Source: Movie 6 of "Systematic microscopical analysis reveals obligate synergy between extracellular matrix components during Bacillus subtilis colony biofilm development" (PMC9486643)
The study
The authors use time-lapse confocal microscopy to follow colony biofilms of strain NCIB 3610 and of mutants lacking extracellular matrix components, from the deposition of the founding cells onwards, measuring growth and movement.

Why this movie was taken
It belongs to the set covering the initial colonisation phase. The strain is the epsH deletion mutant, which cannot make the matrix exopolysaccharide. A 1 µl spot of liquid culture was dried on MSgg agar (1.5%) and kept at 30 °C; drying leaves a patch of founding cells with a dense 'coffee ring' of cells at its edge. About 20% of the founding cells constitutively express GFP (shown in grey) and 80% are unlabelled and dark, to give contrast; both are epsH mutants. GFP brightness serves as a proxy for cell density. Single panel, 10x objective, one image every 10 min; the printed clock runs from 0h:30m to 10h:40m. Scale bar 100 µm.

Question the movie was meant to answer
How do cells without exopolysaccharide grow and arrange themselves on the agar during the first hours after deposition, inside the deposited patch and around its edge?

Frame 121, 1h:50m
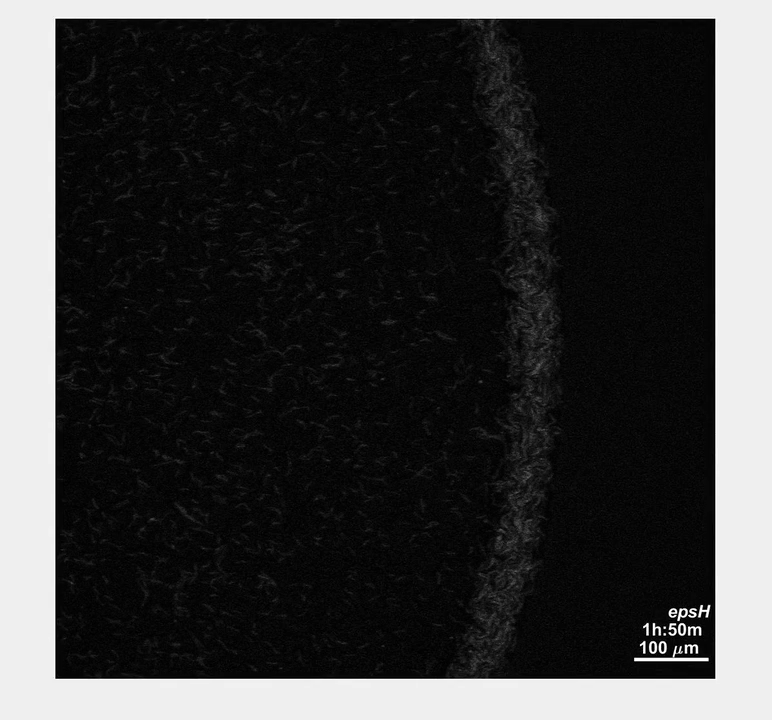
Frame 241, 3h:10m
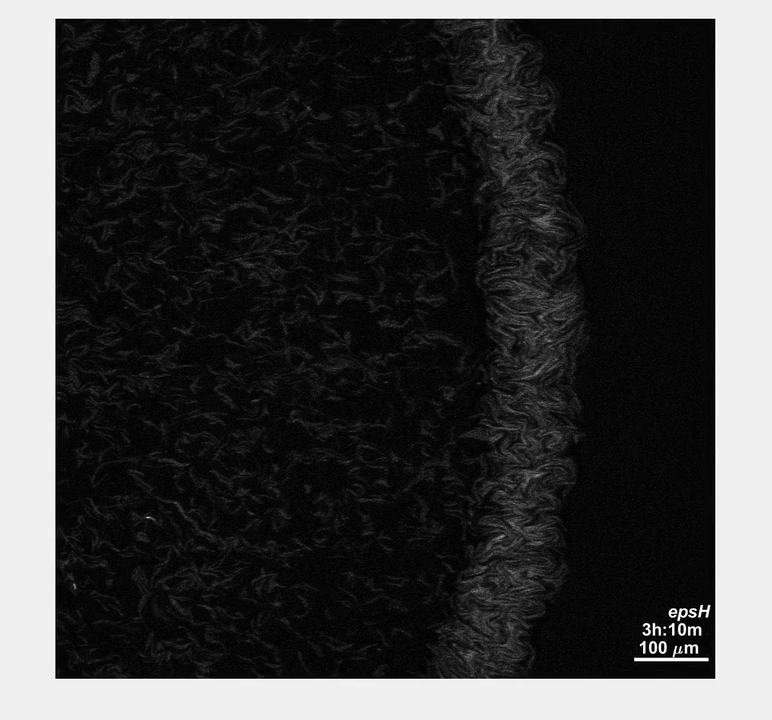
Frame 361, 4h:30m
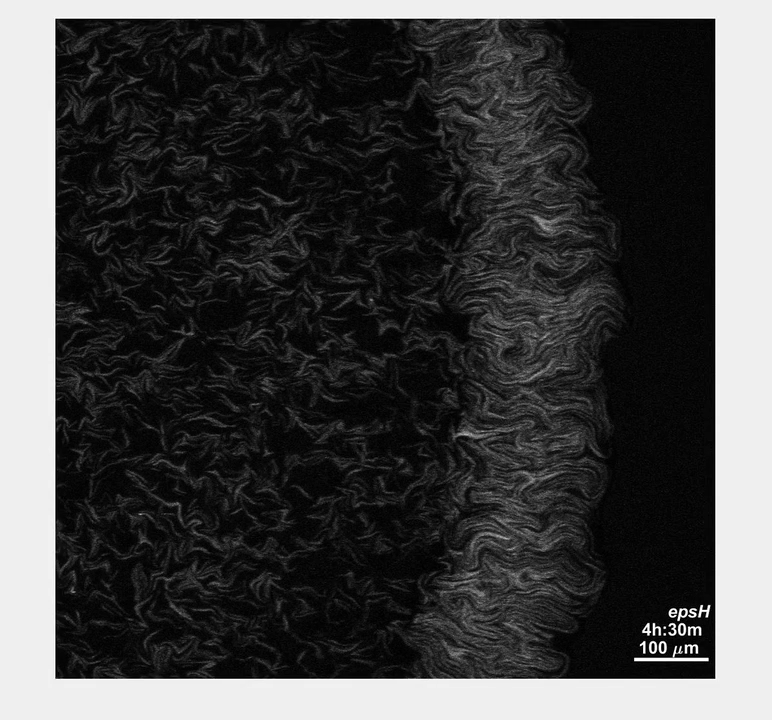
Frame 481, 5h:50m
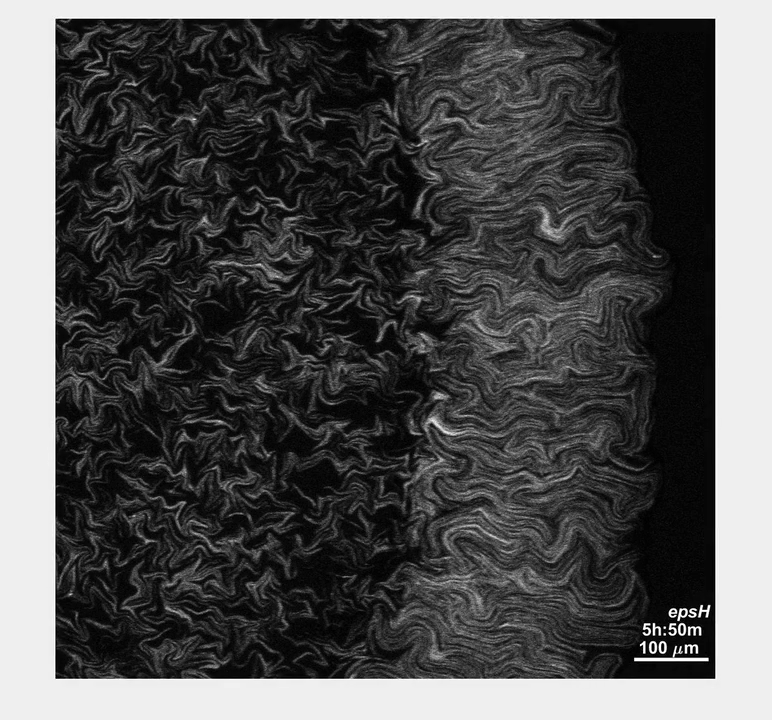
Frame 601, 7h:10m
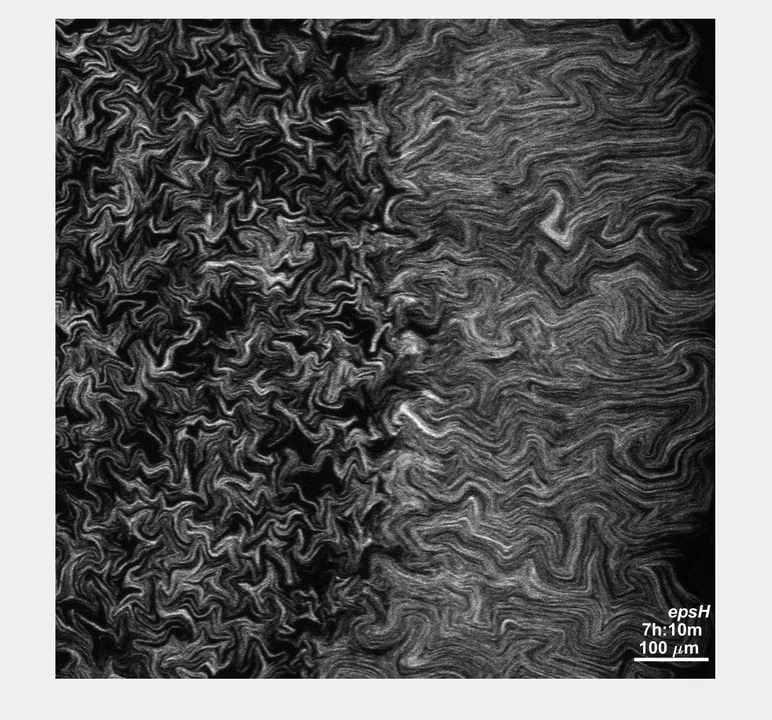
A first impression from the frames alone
The 'mid-ring' hook probably began near the founding ring's outer margin, so a narrow outer strip may have founded most of the outward sheet. Seen: a bright cluster is visible by about 1h:20m, roughly 10–20 µm inside the outer edge of the ring. A bright fold stays at nearly the same place in every later sampled frame and becomes the hook. By my rough reading it drifts only about 20–25 µm outward over nine hours, while the edge beyond it advances more than 200 µm and leaves the field. From 1h:50m to 5h:50m the outer side grows from about 20 to 160 µm (about 8-fold) and the inner side from about 35 to 180 µm (about 5-fold), so stretching is not symmetric about the ring's centre. This refines the notes, which place the still line in mid-ring. Inference: cells deposited in the outermost strip may be the ancestors of most of the outward-spread sheet, a positional founder advantage set by drying. The outer strip may also grow faster, or lose less growth to packing. Distances come from reduced contact sheets and are approximate.

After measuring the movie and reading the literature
Outer margin of dried ring founds outward sheet
In four of four movies, tracking backwards shows that about 90% or more of the area covered outside a dried ring of bacteria by 6.5 hours came from its outer 20 micrometres, as expected when growth pushes cells apart from a slow line inside the ring; whether the outermost cells also grow faster is unsettled.

Limits first: no cells were lineage-marked, division by depth was not measured, each strain has one field, and no null was matched to each ring. Ancestry is inferred from texture tracking, and its cause is untested.

When a drop of Bacillus dries, it leaves a dense ring of cells around a sparse patch. The first reader saw a bright hook, far behind the advancing epsH front, that seemed to begin near the ring's outer margin, and proposed that a narrow outer strip founded most of the outward sheet.

The hook is one continuous group of cells, visible at 0h30. Backward tracking from its core at 6h30 returns to it, 18 µm inside the outer edge and 38 µm from the inner. It drifts about 25 µm outward. From 1h50 to 5h50 the outer side grows 5.4-fold and the inner 4.4-fold, a weaker contrast than first read. The hook is not the still point; it moves like other material of its depth.

Across the whole ring, displacement changes sign about 30 µm inside the outer edge. In epsH and tapA that is near or just inside mid-ring; in WT and especially bslA, with narrower rings, it lies towards the inner margin. Of the area outside the original edge at 6h30, 90% traces to the outer 20 µm, which held 37% of the ring's initial GFP. WT, tapA and bslA give 89, 90 and 95%: 4 of 4 movies, and 32 of 32 blocks at 81% or more. Simulated stretches are recovered within four points. The proposed ancestry is supported.

Most of it is geometry: if cells keep their order, those outside the still line end up outside. GFP outside the edge alone predicts sources shallower than about 25 µm. Beyond that, the outer 12 µm gains more area than any deeper bin in 4 of 4 movies, although a second cut in epsH shows an inner-foot bin equal to the outermost one. Looser packing beside free agar is my inference. Faster outer growth is unsettled: the outermost GFP gain is highest in 4 of 4 movies, but another cut puts the epsH inner margin as high or higher, and tracking errors gather in the outermost bin.

The source paper says that chains emanate from the ring's exterior and that expansion is peripheral; its Fig 2 measures only the interior. The nearest paper shows that founders near the inoculum boundary gain access to free space and predict biofilm composition. What remains new is the depth map inside the dense ring, an early instance of a known principle.

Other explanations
1. Outer cells also grow faster (about 30% as a contributor, 10% as main cause). For: outermost GFP fold highest in 4 of 4 movies (epsH 47 versus at most 35 deeper than 12 µm; WT 50/33; tapA 58/51; bslA 37/36); the next bin is higher in 3 of 4. With equal growth the outer 10 µm of epsH should give about 35% of outside GFP (17/49); it gives 47%; the same arithmetic in WT, tapA and bslA gives 33/48, 38/42 and 46/53%. Against: in epsH with the other cut, inner-margin folds (38-51) match or exceed outer (34-41); the outermost bin gathers pixels traced beyond the nominal start edge. GFP per cell, thickness and labelling confound both.
2. Cluster and hook are different cells (<5%): joined by forward and backward tracking.
3. All ring depths contribute equally outside (<2%): depth >25 µm gives 1-3% of outside area in 4 of 4 movies (a check... bslA 2%).
4. Tracking or drift artefact as the whole explanation (<5%): synthetic recovery, small round-trip error, opposite motion of the two margins. Weaknesses: forward tracks lag the front (127 versus 188 µm); 23% of outside area traces beyond the nominal start edge, 10% by more than 5 µm.
5. A crowded interior limits inward spread, so the still line shifts inward. Suggestive: inner-bin (42-54 µm) area fold 3.2-4.5 epsH, 1.7-2.7 WT, 1.2-1.7 bslA; inward motion only -11 µm in bslA (interior density by eye). But tapA, with a sparse interior, gives 2.3-3.5; 4 fields, inner bins may include interior cells.

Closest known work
NEAREST: PMC9122948 (passages opened). Same: B. subtilis colony biofilms; founders near the inoculum boundary have access to free space, and that position predicts strain share. Differs: position scored around a circle, mainly informative at low founder density, two strains, 24-72 h. New here: only the depth map within a dense dried ring in the first 6.5 h.
PMC7674409 (passages opened): bacterial range-expansion model; about 99% of inoculated lineages lost and a small part of the inoculum gives over half of biomass. Same principle, different organism, simulated lineages, no coffee ring.
PMC10958774 (not opened; abstract opening): pioneers at the front drive demixing.
Searches 29, 30, 34, 35, 36 found no such depth map; the literature reached is limited to title and abstract matches.

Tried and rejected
Brightest-spot tracking alone jumps to the hook's lower arm after 7h10; replaced by flow tracking. Forward tracks lag the front; backward maps were used for shares. The first edge-weighted simulation failed on a coding error and was rerun. The bin outside the nominal start edge shows a meaningless area fold of 119 because it begins almost empty. Shares after 6h30 not estimated, since the front leaves the field at about 7 h. My first wording that faster outer growth was not upheld was too strong and is now 'unsettled'. The claim of independence from matrix was dropped: only four genotypes, one field each.

